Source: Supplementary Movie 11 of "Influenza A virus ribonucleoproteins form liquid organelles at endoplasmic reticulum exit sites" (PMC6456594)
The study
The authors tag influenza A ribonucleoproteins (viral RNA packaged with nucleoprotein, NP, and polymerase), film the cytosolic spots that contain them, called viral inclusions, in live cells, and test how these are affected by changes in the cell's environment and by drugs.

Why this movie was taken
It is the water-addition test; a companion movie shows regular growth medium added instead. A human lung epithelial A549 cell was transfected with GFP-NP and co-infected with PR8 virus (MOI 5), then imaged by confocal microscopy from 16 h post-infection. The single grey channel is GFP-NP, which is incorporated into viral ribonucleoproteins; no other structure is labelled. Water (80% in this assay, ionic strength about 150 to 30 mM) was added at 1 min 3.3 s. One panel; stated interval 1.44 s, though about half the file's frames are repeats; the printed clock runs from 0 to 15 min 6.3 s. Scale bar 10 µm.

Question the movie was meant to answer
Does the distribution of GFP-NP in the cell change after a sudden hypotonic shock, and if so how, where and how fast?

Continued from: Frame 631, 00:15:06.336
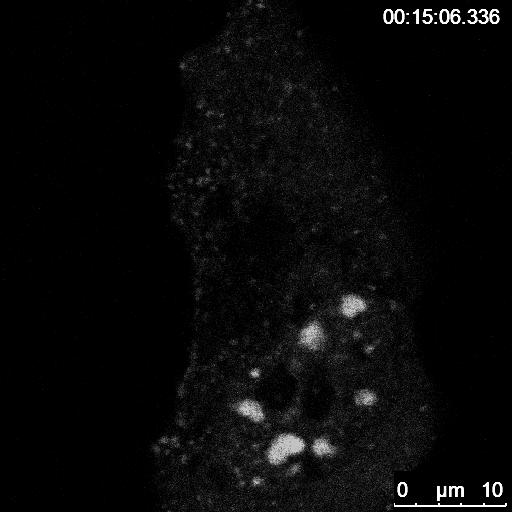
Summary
Late in infection, exported vRNPs gather in cytosolic inclusions; from other work, Rab11 membranes help collect them. Before water, this cell had many bright cytosolic GFP-NP inclusions, holding about 28% of the cytosolic signal toward the tapered end, and a second set of 1.5-2 µm bodies in a hazy compartment, probably the nucleus, with two NP-poor voids, probably nucleoli. The signal vanished at 1:03, probably because focus was lost. At 1:17 both populations were back, little changed. Cytosolic inclusions then faded steadily, to under a fifth of the signal by 1:58 and about a tenth by 5 min, leaving a nearly smooth cytosol. The presumed nuclear bodies followed later and only partly: from about 3:15 they shrank together, reaching half of their earlier light near 5:45-6:00. They then regrew about 2.3-fold by 14:00 while the nuclear haze halved, so NP probably moved back from the nucleoplasm into bodies. A lower pair joined, probably partially, from about 9 min into an irregular mass still unrounded at 15:06. Faint cytosolic spots increased slightly from about 13:30 and abruptly with a focal change at 14:03, and persisted.

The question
Yes. GFP-NP changes from many bright cytosolic inclusions (0:00) to an even, dim cytosol (5:00 to 13:00), throughout the cytosol including the edges and tapered end. Loss is under way within about 55 s of water, half complete by 2 min and at its floor by 4-5 min; the first 14 s are hidden by lost focus. The disappearance at 1:03 and the fading at 2:29 and 3:07 are not dissolution. High sections before and after water show the same loss, so focus alone does not explain it. In the companion movie, medium causes the same blackout and bleaching dims the cells by half, yet inclusions keep their share of the signal; water is therefore the likely cause, from one movie in each arm. This fits independent reports that influenza inclusions dissolve in hypotonic shock (PMC10154025). The cytosolic haze never brightens as released NP should make it do, but bleaching and swelling would hide this, and in-plane swelling is not clear.

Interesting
1. The presumed nuclear bodies shrink and then regrow, while cytosolic inclusions hardly recover. Rabies virus condensates also re-form within 10-15 min of hypotonic shock (PMC5498545). The nuclear bodies may track a concentration that falls and recovers with cell volume, while vRNP inclusions may need membranes or transport to rebuild. Confidence is high for the shrinkage and regrowth, low for the cause. A DNA stain, cell-volume dye and z-stacks during shock would test it.

2. Two lower bodies join but stay angular for minutes, suggesting viscous or gel-like material, possibly confined by chromatin. Confidence is low to moderate, because the notch between them changed with focal depth. Bleaching half a body and measuring recovery, with 3D imaging, would separate slow mixing from contact.

3. The presumed nucleus shifts about 2 µm from start to end. Spacing between bodies along its long axis shortens by about 10% by 5 min and then mostly returns, instead of stretching as simple in-plane swelling would predict. The nucleus may swell in height, or tilt as the cell changes shape. Confidence is moderate for the spacing, low for the cause. Measuring cell and nuclear volume in 3D, with and without volume-regulated anion channels, would test it.

